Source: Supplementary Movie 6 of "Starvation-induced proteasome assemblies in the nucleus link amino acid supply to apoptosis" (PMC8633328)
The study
The authors remove nutrients from cultured mammalian cells by placing them in HBSS, a salt solution with glucose as the only nutrient, and study where proteasomes go in the nucleus and how the nuclear proteasome foci behave.

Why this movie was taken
It is part of tests of how the foci respond to abrupt physico-chemical changes without detergent. Living IMR90 cells (primary human lung fibroblasts) stably expressing PSMB4-GFP (green, a subunit of the proteasome catalytic particle) were first kept in HBSS so that foci were present, then placed in hypotonic buffer (10 mM Tris pH 7.3), then in the same buffer with 200 mM NaCl. The times of the solution changes are not stated. Red is propidium iodide, a DNA dye that enters cells whose plasma membrane is compromised. Single panel, live fluorescence microscopy; the printed clock runs from 00:00 to 07:49, apparently min:s, which gives about 7 s per frame. No scale is given.

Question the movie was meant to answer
Does changing the salt concentration around the cells affect the nuclear PSMB4-GFP foci, and does the plasma membrane stay intact meanwhile?

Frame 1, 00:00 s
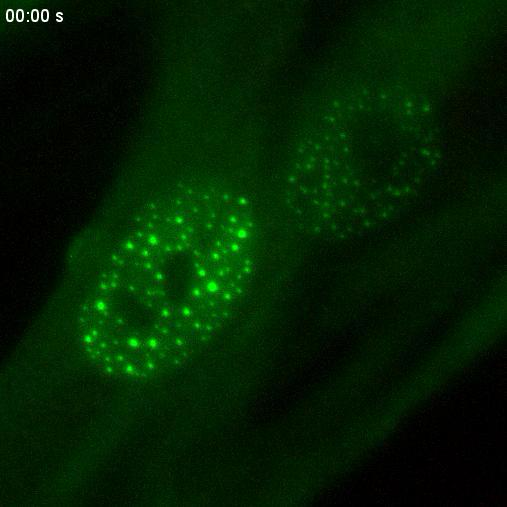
These starved lung fibroblasts have gathered part of their nuclear proteasome pool into foci. The proteasome is the cell's main protease for ubiquitin-tagged proteins: its barrel-shaped catalytic core, which contains PSMB4, cuts proteins that regulatory caps unfold and feed in. In well-fed cells it is normally spread through the cytoplasm and nucleoplasm. Here, PSMB4-GFP marks dozens of discrete, roundish foci of unequal size in two nuclei, above a weaker nucleoplasmic haze, while the elongated cell bodies carry only dim, diffuse signal. The foci therefore probably coexist with a dispersed pool. They avoid large dark areas inside the nuclei, most likely nucleoli. The second nucleus has smaller, fainter foci, perhaps because it expresses less reporter or lies partly out of focus.

In other work, hyperosmotic stress drives proteasomes into nuclear condensates in which the shuttle factor RAD23B makes multivalent contacts with ubiquitin chains (PMC11911490). If similar contacts hold these foci, water influx and dilution in hypotonic buffer could dissolve them, and added salt might restore crowding or instead screen charged contacts. Propidium iodide is meant to test whether such changes occur behind an intact membrane. No dye signal is detectable yet, even around the cells, so unstained nuclei say nothing about the membranes so far. The foci are at their starting state, apparently still in HBSS.

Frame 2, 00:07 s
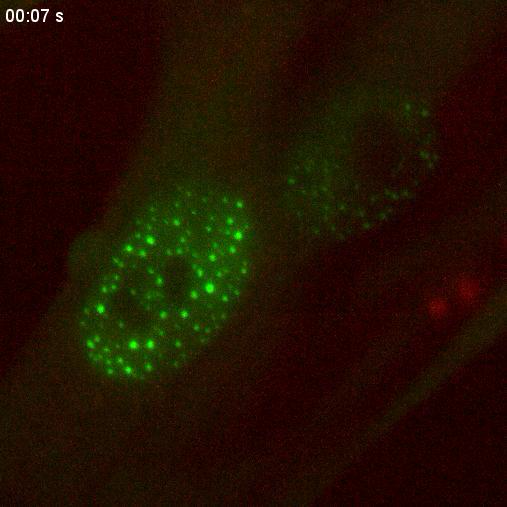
The proteasome foci persist through what is probably the first solution change. Propidium iodide signal has risen everywhere, including the cell-free space, as expected if buffer carrying the dye had just arrived.

Both nuclei exclude the dye, so no membrane breach is evident, although seconds of exposure make this a weak test. The two blurred propidium iodide-positive bodies lie outside these nuclei and may be dead-cell material, either carried in by the flow or already there and only now stained.

In the brighter nucleus, nearly all the PSMB4-GFP foci keep their arrangement and contrast, and the nucleus has not visibly swollen. If hypotonic buffer has arrived, too little water has probably entered to dilute the contacts holding the foci together. The second nucleus keeps most of its foci too, but they are about a quarter weaker. The green fluorescence background has also fallen across the cells, so a focus or intensity shift could explain this as well as early dissolution.

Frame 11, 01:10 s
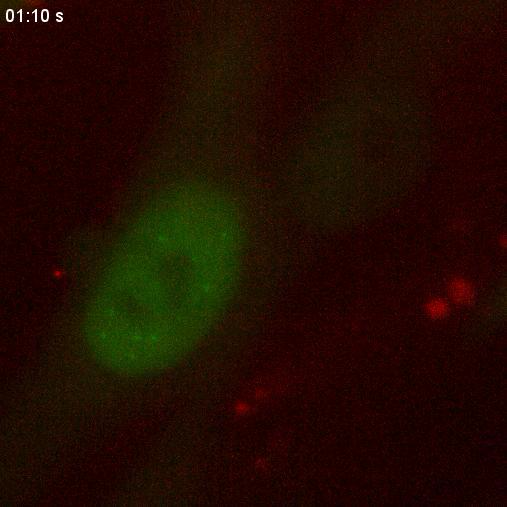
The starved fibroblasts are dissolving their proteasome foci, most of them within seconds. In the brighter nucleus, strong PSMB4-GFP foci fall from about 95 at 00:07 to about 30 by 00:21 and about 10 by 01:10; weaker foci go first, while the brightest dim in place. Focus softens near 00:21 and exaggerates the first drop, but the last foci stay sharp as they fade, so defocus alone cannot explain their loss. The fainter nucleus loses its foci by about 00:21, which makes early dissolution a likelier reading of its dimming at 00:07.

The nucleoplasmic haze stays nearly level rather than rising. The foci held only about a seventh of the brighter nucleus's signal, so their release would brighten the haze little, and dilution could cancel it. Most of the nuclear signal remains and the cytoplasm gains none, so release is still likelier than destruction or export.

Both nuclei still exclude propidium iodide, although it stains material outside them, so gross membrane rupture is unlikely. Hypotonic buffer probably acts by drawing in water, diluting proteasomes, their partners and surrounding crowders until weak contacts no longer hold. Such rapid loss fits condensates better than stable aggregates. The nuclear outline does not widen: it narrows, and surviving foci draw together by roughly 15-20% across the short axis. The cell may be rounding up in height as it swells, but swelling itself remains inferred. The nucleoli still hold little PSMB4-GFP.

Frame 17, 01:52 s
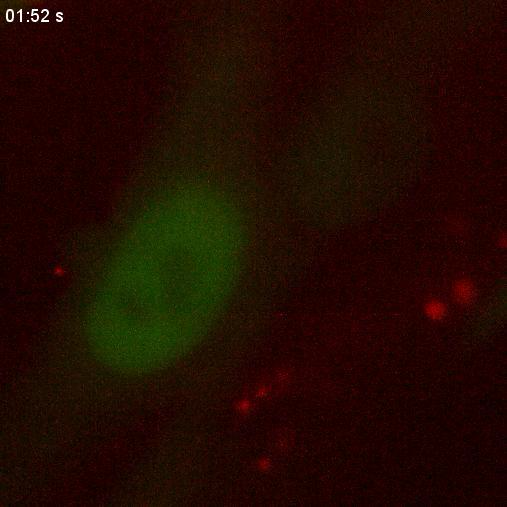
The brighter nucleus is finishing the dissolution: its last proteasome foci, which were among its brightest at the start, dim where they sit. About nine strong foci remain at 01:10, three at 01:31 and none from 01:38, leaving PSMB4-GFP evenly spread through the nucleoplasm. Most of the remnants weaken while the nucleoli are still crisply outlined, which supports real dispersal. The final few disappear as focus shifts at 01:38, so their exact end point is uncertain. Larger foci probably last longer because they hold more material for their surface area.

The released proteasomes seem to stay mostly in the nucleus, since the cytoplasm gains no signal. The nuclear haze falls by about 5% before the focus shift and further with it, which could reflect dilution by water, bleaching or defocus. The softer nucleolar edges likewise need not mean that proteasomes have entered nucleoli.

Both nuclei still exclude propidium iodide after more than a minute of apparent exposure, so dissolution occurs without a detectable membrane breach. No foci return, giving no sign yet that salt has acted.

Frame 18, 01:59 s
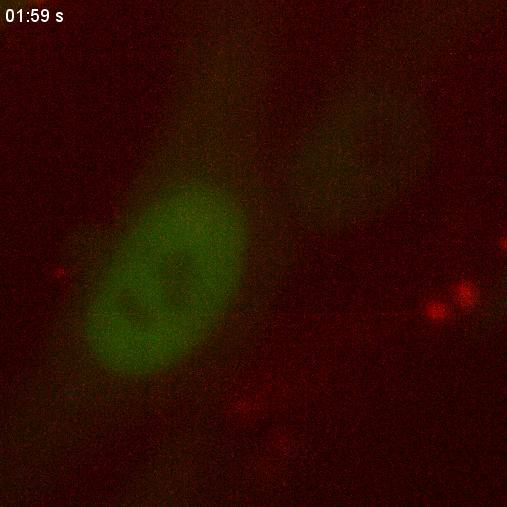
The brighter nucleus keeps its proteasomes dispersed: seven seconds on, PSMB4-GFP is still evenly spread through the nucleoplasm and no foci have re-formed. The nucleoli are again clearly outlined as regions poor in PSMB4-GFP, so their softer edges at 01:52 were probably due to focus, and the released proteasomes remain largely excluded from them. With focus better and still no foci, the dissolution now looks complete.

Propidium iodide haze jumps by about 40% within this one interval, evenly over cell-free space and both cells. Such a uniform step suggests that the fluid was exchanged, possibly for the 200 mM NaCl buffer, although a change in illumination could also produce it. Several stained specks below the brighter nucleus blur at the same time, which fits the focus shift. Dye entering a breached cell should bind DNA and nucleolar RNA and make the nucleus stand out from its surroundings; neither nucleus does, so there is still no sign of membrane failure. If salt has arrived, it has had only seconds to act.

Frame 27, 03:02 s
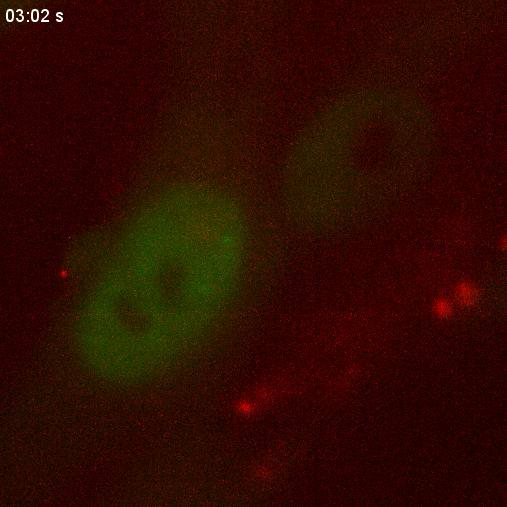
The proteasomes stay dispersed for another minute, and the brighter nucleus gives only a hint of renewed clustering. A single faint PSMB4-GFP spot near its margin emerges gradually from about 02:41 and is clearest at 03:02, close to where one of the last remnants had faded. It could be a new focus, as salt restores crowding, or a remnant that focus has brought into view.

The cells still look as if they are taking up water. The brighter cell's cytoplasmic PSMB4-GFP falls steadily by about a third and its nuclear outline grows by about 5%, as dilution and mild swelling would give, though focus could contribute. If salt buffer came with the dye step at 01:59, it has not yet reversed this. Both nuclei show their nucleoli more clearly, with the fainter nucleus now revealing a large one, so dispersed proteasomes still largely avoid these bodies.

Propidium iodide now accumulates in a diffuse strip beside the fainter nucleus, roughly tripling above the background. It lies where thin, dim cell bodies were seen at the start, so a third cell or its remains may be taking up dye. The two nuclei and their RNA-rich nucleoli remain unstained. A stained speck over the brighter nucleus brightens and then dims in place, more like attached debris passing through focus than dye entry.

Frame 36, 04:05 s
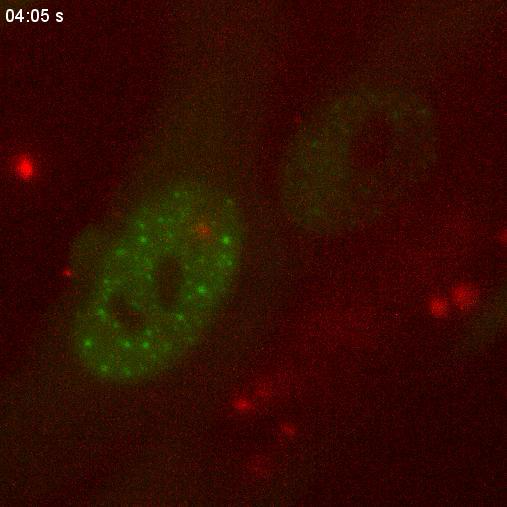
The starved fibroblasts are re-forming nuclear proteasome foci, so their dissolution was reversible. In the brighter nucleus, about 15 strong foci are detectable at 03:09 and over 50 by 04:05. A step to sharper focus helps reveal the first ones, but foci keep gaining contrast while the nucleolar outlines stay steady. The tentative spot at 03:02 becomes one of the brightest, so it was probably a real focus. The fainter nucleus also gains small foci. Many early foci appear near places that held the brightest ones at the start, more often than chance placement predicts, so chromatin niches or undetected remnants may seed them.

The total nuclear signal does not rise as foci grow, and a minute is too short for much new proteasome synthesis, so dispersed particles are probably reassembling. The brighter cell's cytoplasmic signal, after falling until 03:02, now recovers by about a third, as if water were leaving. The 200 mM NaCl buffer has therefore probably taken effect: at roughly 400 mOsm it would restore crowding, apparently outweighing any charge screening. The nucleus itself does not clearly shrink.

The stained speck stays over the brighter nucleus. Neither nucleus stains as a whole, arguing against gross membrane rupture in these two cells, but the propidium iodide strip beside the fainter nucleus keeps strengthening.

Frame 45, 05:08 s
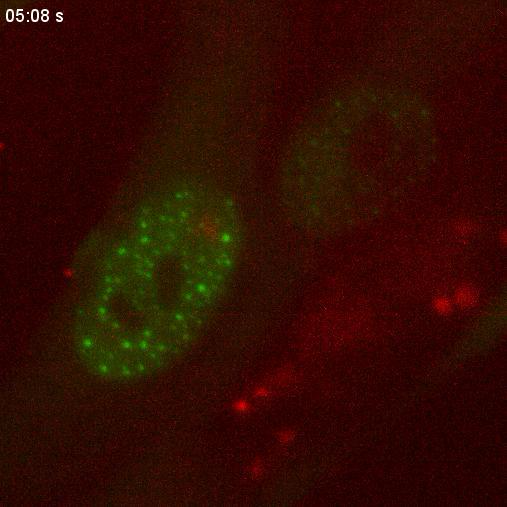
The brighter nucleus continues to gather its proteasomes into foci, now more slowly. Existing PSMB4-GFP foci brighten in place and additional small ones become visible, while the haze between them hardly changes, so only a small share of the dispersed pool is probably joining them. The clearest step comes near 04:33, when propidium iodide specks outside the nucleus also sharpen, so better focus exaggerates the gain. Little changes afterward, suggesting that assembly is approaching a new balance with the dispersed pool. No fusion is evident, so growth by recruitment is more likely than merging. The fainter nucleus keeps its weak foci, and nucleoli in both remain poor in PSMB4-GFP.

A rounded cytoplasmic bulge beside the brighter nucleus becomes less distinct. It could be a swelling bleb retracting as salt draws water out, but focus could explain this too.

Propidium iodide is beginning to mark the fainter nucleus's nucleolus, faintly but above the surrounding nucleoplasm, while the brighter nucleus stays unstained. The strip beside the fainter nucleus also gains about half as much signal again above background. Dye may therefore be seeping into the fainter cell and into a neighbouring cell or its remains, where it would bind RNA; neither nucleus stains as a whole.

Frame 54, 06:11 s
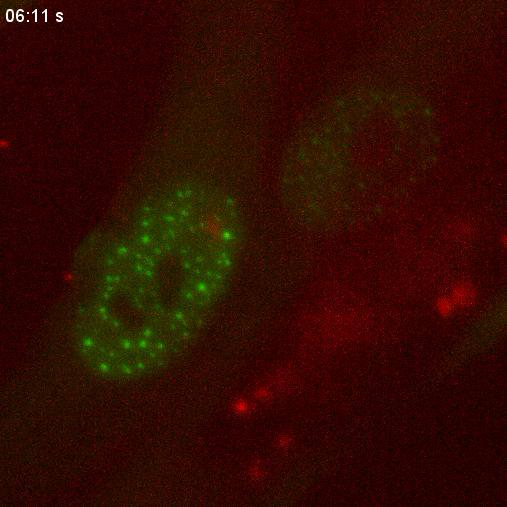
The proteasome foci have settled close to a steady state: over this minute, the brighter nucleus keeps nearly the same set of PSMB4-GFP foci, in almost the same places and at similar brightness. Assembly has therefore probably reached balance with the remaining nucleoplasmic haze, although unchanged brightness cannot show whether individual proteasomes still exchange. Neighbouring foci stay separate, with no clear fusion. Surrounding chromatin may restrict their movement, as it does for other nuclear condensates. The fainter nucleus also retains its weak foci, and nucleoli in both remain poor in proteasomes.

The rounded cytoplasmic bulge beside the brighter nucleus is distinct again, so its earlier fading was more likely due to focus than to a bleb retracting.

The two cells now differ in their dye exclusion. The brighter nucleus and its nucleoli stay unstained after about six minutes of apparent exposure, which strengthens the case for an intact membrane there. In the fainter nucleus, the nucleolar propidium iodide signal nearly doubles over the minute and the nucleoplasm brightens slightly, as slow entry with binding to nucleolar RNA would produce. Glow from the strengthening strip beside it could add a general haze but would not outline the nucleolus. Two stained bodies outside the nuclei drift into contact, as loosely held debris might.

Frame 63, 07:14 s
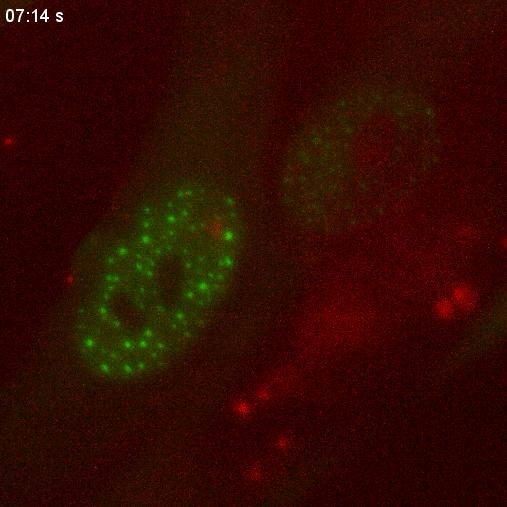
The proteasome foci hold their near-steady state for another minute. In the brighter nucleus, nearly the same PSMB4-GFP foci stay in place at similar brightness, with no clear fusion, loss or new assembly. The re-formed state is therefore stable for at least two minutes, probably because conditions around the cells are no longer changing and foci are balanced with the remaining haze. The fainter nucleus shows its small foci slightly more distinctly, a change small enough to be due to focus.

Propidium iodide keeps accumulating in the fainter nucleus. Its large nucleolus stands out more clearly than at 06:11, and the nucleoplasm around it has risen a little too, whereas the brighter nucleus's nucleoli stay dark. Slow dye entry and binding to nucleolar RNA fit this best. Background showing through a place poor in PSMB4-GFP does not: this nucleolus already lacked PSMB4-GFP around 03:00, when it had no clear dye signal. The fainter cell therefore probably has a slight, continuing leak, while the absence of strong whole-nucleus staining still argues against gross rupture.

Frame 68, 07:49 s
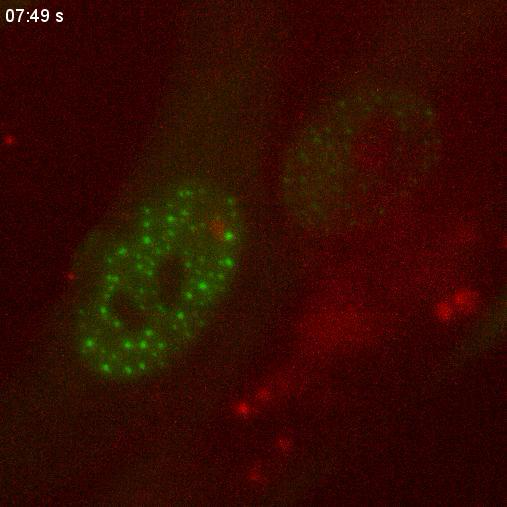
The proteasome foci remain near steady state to the end. The brighter nucleus keeps essentially the same PSMB4-GFP foci, in place and at similar brightness, and the fainter nucleus keeps its small ones, so the re-formed state has now lasted more than two and a half minutes.

The propidium iodide signal in the fainter nucleus's nucleolus and nucleoplasm is still creeping upward, which supports a slow leak in that cell. The brighter nucleus stays unstained, so its foci dissolved and re-formed within minutes without detectable membrane damage, as expected of reversible condensates. In the fainter cell, dissolution came minutes before any dye signal, and its foci have persisted while dye enters, so the leak is unlikely to be what controls them.

The likely cause is water entering and then leaving, which would change crowding inside the nucleus. However, NaCl raises both osmolarity and ionic strength, and the solution-change times are inferred, so this movie cannot separate the two; a non-ionic osmolyte such as sorbitol could.

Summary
Starved fibroblasts hold nuclear proteasomes in foci that appear to exchange reversibly with a dispersed pool, according to conditions around the cell. At 00:00, PSMB4-GFP marks dozens of foci in two nuclei, outside the nucleoli. They persist at 00:07, when propidium iodide haze suggests that new buffer has arrived, then disperse. In the brighter nucleus, strong foci drop from about 95 to 30 by 00:21, partly exaggerated by focus, and to none by 01:38. The haze between foci does not rise, but foci held only about a seventh of the signal and most nuclear signal remains, so proteasomes are probably released rather than destroyed.

One tentative focus appears by 03:02. Many form from 03:09 to 04:05, strengthen until about 05:08, then stay nearly steady to 07:49. This is too fast for much new synthesis and points to reassembly. Probably, water entering in hypotonic buffer dilutes weak multivalent contacts, and 200 mM NaCl draws it out and restores crowding. The brighter cell's cytoplasmic signal fits this: it falls until 03:02, then partly recovers as foci return. The strongest foci regain a little over half their starting contrast. Nuclear signal is almost constant after 05:08, so bleaching is a poor explanation; incomplete recovery or focus is likelier.

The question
The movie answers this partly. The foci clearly dissolve and re-form (00:07, 01:59, then 04:05 and 07:49), in the order expected from low salt followed by added salt. Because the solution changes are not timed, linking each step to its buffer is an inference: the dye haze steps up at 01:59, but foci and cytoplasm turn around only near 03:02-03:09. Tris buffer also removes glucose, calcium and magnesium, and NaCl changes osmolarity and ionic strength together.

Membrane integrity differs between cells. The brighter nucleus excludes propidium iodide throughout. The fainter nucleus excludes it while its foci dissolve, but from about 04:30 its nucleolus, and more weakly its nucleoplasm, gain dye until the end, probably a slow leak. A strip beside it, where thin, dim cell bodies lay, takes up dye progressively and more strongly. In the paper's detergent movie (Supplementary Movie 4), dye fills each nucleus within roughly half a minute of its foci dispersing, with nucleoli brightest; neither nucleus here shows such rapid filling. Only two nuclei are assessed.

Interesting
First, early re-formed foci in the brighter nucleus return near the original positions of its brightest foci: 8 of the first 14 lie close to one of the 20 brightest at 00:07, against about 3 expected by chance. Chromatin niches or undetected remnants could seed them. I am fairly sure of the match, less of its cause. Tracking repeated cycles with labelled chromatin would test it.

Second, the brighter nucleus narrows as its foci dissolve: surviving foci draw together by roughly 15-20% across the short axis, then spread only partly by 03:09-04:05, ending about 9% closer than at 00:07. Most of this narrowing precedes re-formation, so compaction by the final buffer cannot be its main cause. Rounding up in height is possible, but tilt or focus could mimic it, so confidence is low. Three-dimensional volume imaging would help.

Third, the fainter nucleus loses its foci sooner, yet regains a similar fraction of its 00:07 contrast, about 60%, on a similar schedule. Its proteasome concentration may sit nearer the assembly threshold; alternatively this cell, which later takes up dye, may swell faster or have a weaker membrane. Focus is also plausible, so confidence is low. Measuring endogenous proteasome, cell volume and dye entry across many cells would distinguish these.

